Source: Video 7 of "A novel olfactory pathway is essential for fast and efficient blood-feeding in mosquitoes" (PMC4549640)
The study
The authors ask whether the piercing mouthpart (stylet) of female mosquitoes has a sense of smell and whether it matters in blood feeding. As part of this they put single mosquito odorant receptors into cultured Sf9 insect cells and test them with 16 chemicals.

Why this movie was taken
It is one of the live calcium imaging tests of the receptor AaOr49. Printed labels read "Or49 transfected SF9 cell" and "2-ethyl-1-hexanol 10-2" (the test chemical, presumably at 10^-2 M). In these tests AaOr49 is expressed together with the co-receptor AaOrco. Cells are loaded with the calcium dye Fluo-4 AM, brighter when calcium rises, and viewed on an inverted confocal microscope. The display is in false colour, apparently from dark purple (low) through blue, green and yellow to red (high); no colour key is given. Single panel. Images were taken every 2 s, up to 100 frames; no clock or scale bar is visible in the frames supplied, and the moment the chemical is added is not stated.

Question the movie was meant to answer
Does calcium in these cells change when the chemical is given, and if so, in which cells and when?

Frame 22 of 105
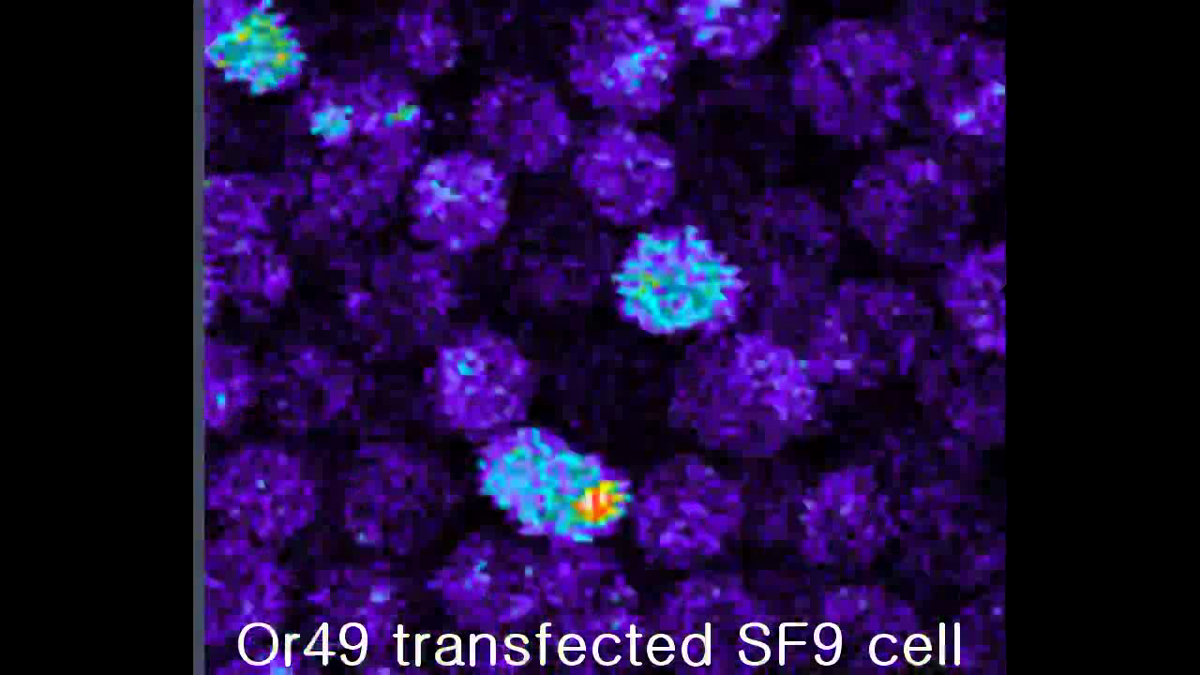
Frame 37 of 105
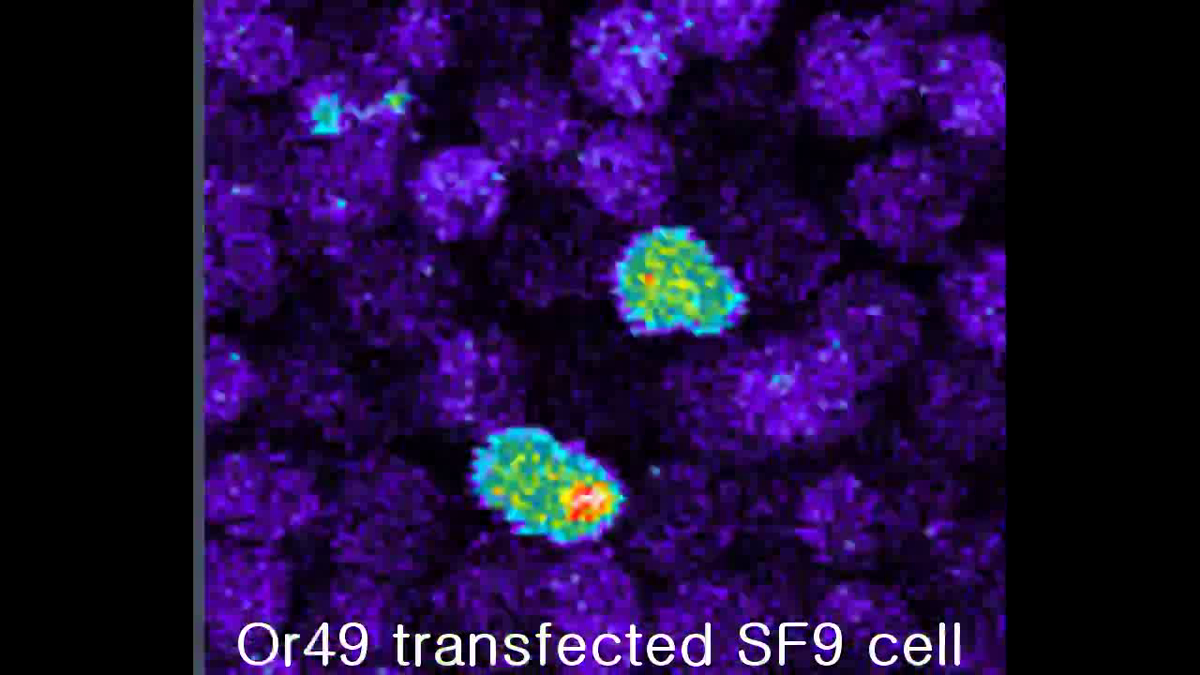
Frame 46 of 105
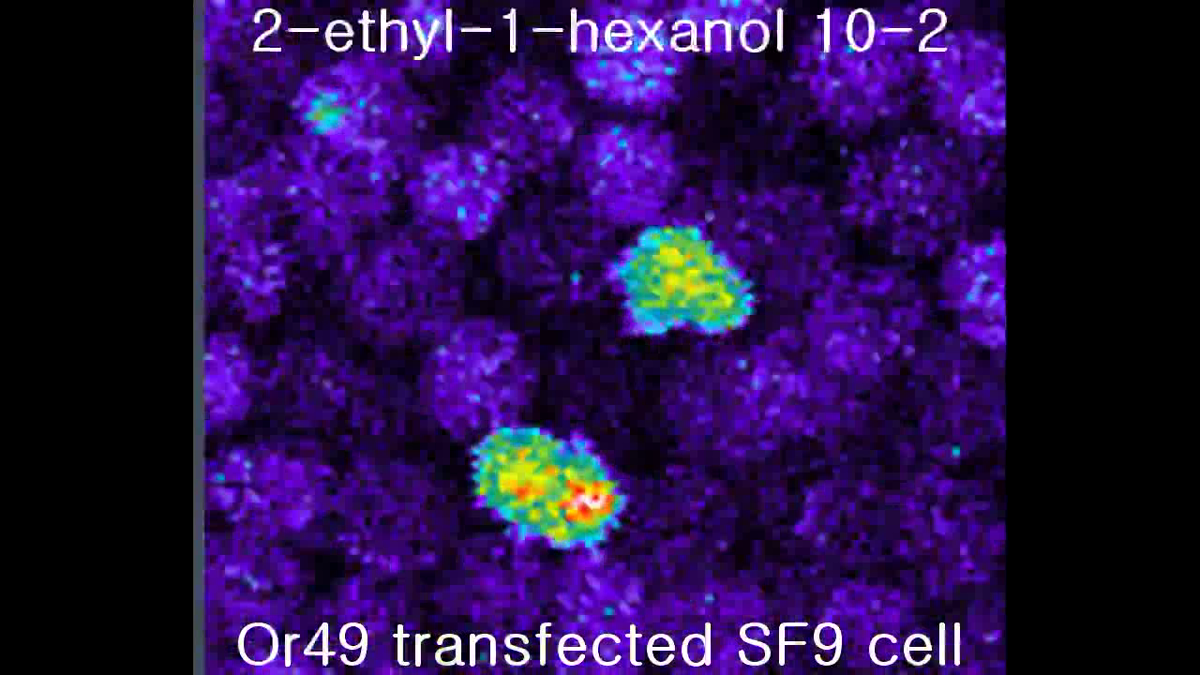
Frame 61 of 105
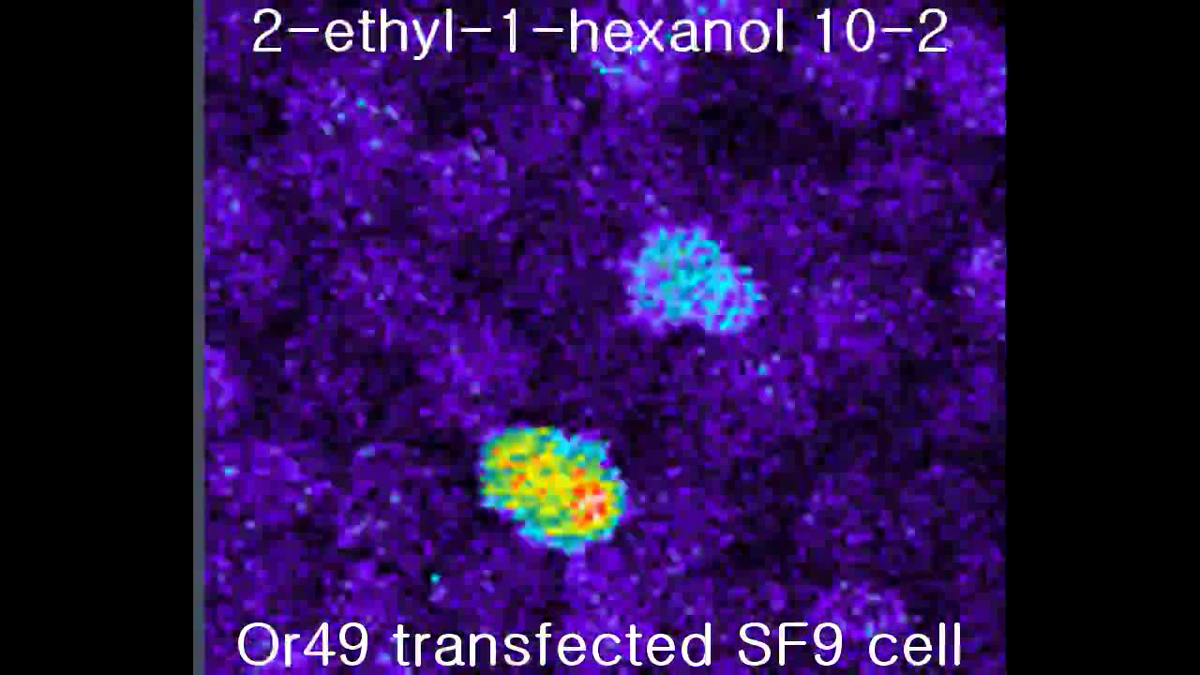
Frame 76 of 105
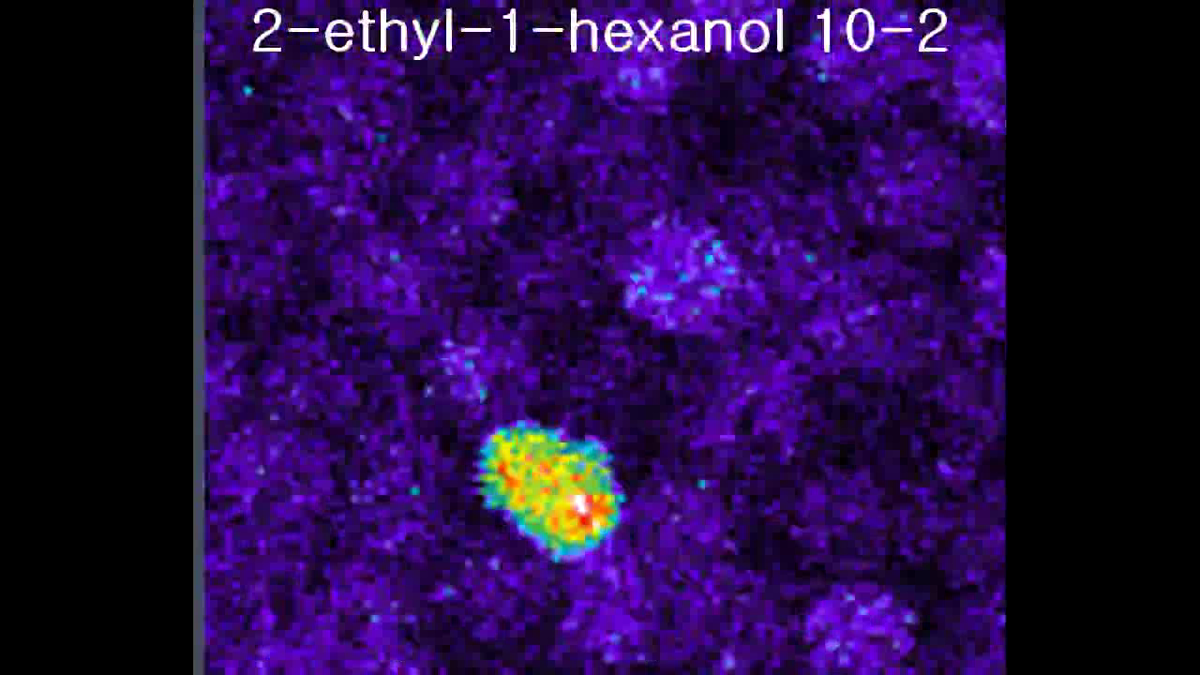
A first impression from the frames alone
One cell rises, grows a side lobe, then fades below its own starting level. Frames: after the jolt the cell brightens throughout (about 30-41) and its outline turns from round to wedge-shaped. By about 50-61 a small rounded lobe stands out on one side. The whole cell then dims image by image until it barely exceeds its neighbours and is below its own raised start (76). Established knowledge: pumps clearing calcium after channel closure should return a cell to about its own baseline, whereas a leaking cell first lets calcium in and then loses dye. Inference: rise, lobe, then loss below baseline reads more like progressive membrane failure with a bleb than a simple receptor transient. A scored 'response' could therefore be the first phase of permeabilisation, or of channel-driven overload. If the bright start reflected spontaneous Orco opening, channel block or closure could also take the cell below baseline.

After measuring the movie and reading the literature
Some odour-test cells brighten, then fade away
In three recordings of cells carrying mosquito smell receptors, 6 of 15 bright cells faded while a strong odour was tested, and two were measured to brighten first and then fade in place below their starting level, which may mean they lost their dye through a damaged membrane, although this was not tested.

What decides the mechanism is missing. Telling lost dye from falling calcium needs a dead-cell dye, a calcium-insensitive dye or a final ionophore pulse, and telling the receptor from the chemical needs control movies. None is available.

What is seen is firm. The central cell starts at about 37 on a reconstructed, ordinal colour scale, peaks at 55 at frame 40, passes below its own start by frame 61 and ends near 13. It stays in place. The lower bright cell climbs from 31 to 64 in the same images and stays up, which excludes bleaching and gain. Counted over four movies, 6 of 15 bright cells fall: 2 of 3 here, 3 of 6 in Video 8, 1 of 4 in Video 6 and, by eye, 0 of 2 in Video 5. The whole sequence, a measured rise and then a fall below the first tracked level, holds for only 2 of 15: the central cell and the Video 6 cell (32, 43, 9). Two Video 8 cells rise and fall but remain bright, and the top-left cell here falls without a measured rise.

My preferred reading is that some bright cells lose dye through a failing membrane (about 60%). For it stand the collapse of one Video 6 cell after a long plateau while its neighbours hold, and, in the main movie, rising haze and fading dim cells. Against it stand 9 of 15 cells that do not fall, a blebbing Video 8 cell that keeps its signal, haze that precedes the main fall of the central cell, and a Video 6 field that stays dark around the collapsing cell, where the one sampled dim neighbour brightens. A calcium fall from a raised start with dye retained (24%) and loss from the optical section (11%) remain open; the neighbour's edge does blur late. The lobe fills late and fades in step with the body, so it is probably the same cell, but a second cell beneath is possible.

In what I read and viewed, the paper shows only the rise, as single scores or before/after pairs. Its untransfected control scores about 0.07 for this chemical, so the rise may well need the receptor; nothing here shows the scored response to be false. Dye leakage lowering the signal of damaged cells is known from electroporation. What is left as new is its possible occurrence in an odorant receptor assay: a caution about following cells to the end at 10^-2, not a demonstrated mechanism.

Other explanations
1. Calcium falls and dye stays (channel closing, desensitising or being blocked, from a raised start; about 24%). For: end levels (13 and 9) stay slightly above dim neighbours and never go below them; fallers start raised; Video 6 shows no haze. Against: collapse after a long plateau in one cell while its neighbours, given the same odour, stay up. Would be settled by an ionophore pulse; not done.
2. The cell leaves the optical section (about 11%). For: jolt at frame 22, no z-stack, lower-cell edge widens from 2 to 4.5 bins by the end. Against: edge is only 2.5-3 bins through frame 76, centroid stable, outline does not shrink; neighbours of the Video 6 cell look sharp (by eye, not measured).
3. Display, gain, bleaching or splicing (about 3%). Against: lower cell stays up in the same images; repeats removed.
4. Quenching by odour or solvent (about 2%). Against: neighbouring bright cells not dimmed.
Lobe only: one cell changing shape or blebbing (about 60%) or a second cell partly beneath that responds later (about 40%). For one cell: falls in step (0.91-0.98) and outline rounds later. For two: fringe on that side before the rise and late filling.

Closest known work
Nearest: PMC7247012 (opened in passages). Electroporated mammalian cells loaded with calcium dyes: the authors attribute unexpectedly low signal at harsh doses to possible dye leakage or sequestration. Same: permeabilisation can raise and then lower a calcium-dye signal. Differs: electric pulses, no odorant receptor, not Sf9.
PMC6294780 (opened in passages): Fluo4 rises before dead-cell dye enters pyroptotic macrophages, with swelling and blebs near loss of integrity. Differs: gasdermin pores, minutes not seconds; fall of Fluo4 not reported in the passages read.
PMC6001824 (opened in passages): Sf9 odorant receptor assay with Fluo-4, screened at 10^-6 M on a plate reader; single-cell fate not visible.
PMC4549640 (source, opened in passages): reports the rise only.
PMC6503997 (not opened, search abstract only): a pore-forming toxin causes swelling and death in Sf9 cells.
Left as new: only the setting, that is, the in-place fade after a rise in single cells of an odorant receptor calcium assay. Searches 23-26, 31-34 and 39 did not return it (titles and abstracts only).

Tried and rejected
Bleaching, gain and repeated frames as the cause: rejected. Lateral drift: rejected. Global focus jump at the time of the fall: unlikely, though the edge widens late. Haze as mainly the central cell's dye: rejected, it comes too early. Tight link between blebs and fading: not supported (Video 8). Area growth as evidence of swelling: withdrawn, since threshold, lobe and late noise affect it. Technical: a radial edge measure failed in a check and was replaced by a line profile; the top-left windows of a check were affected by the jolt and replaced; in Video 8 the track of the left cell of the right-hand pair slides onto its partner, so its late rise is not used. Not done: measured traces in Video 5, pre-label traces in Video 8, edge sharpness in Video 6.

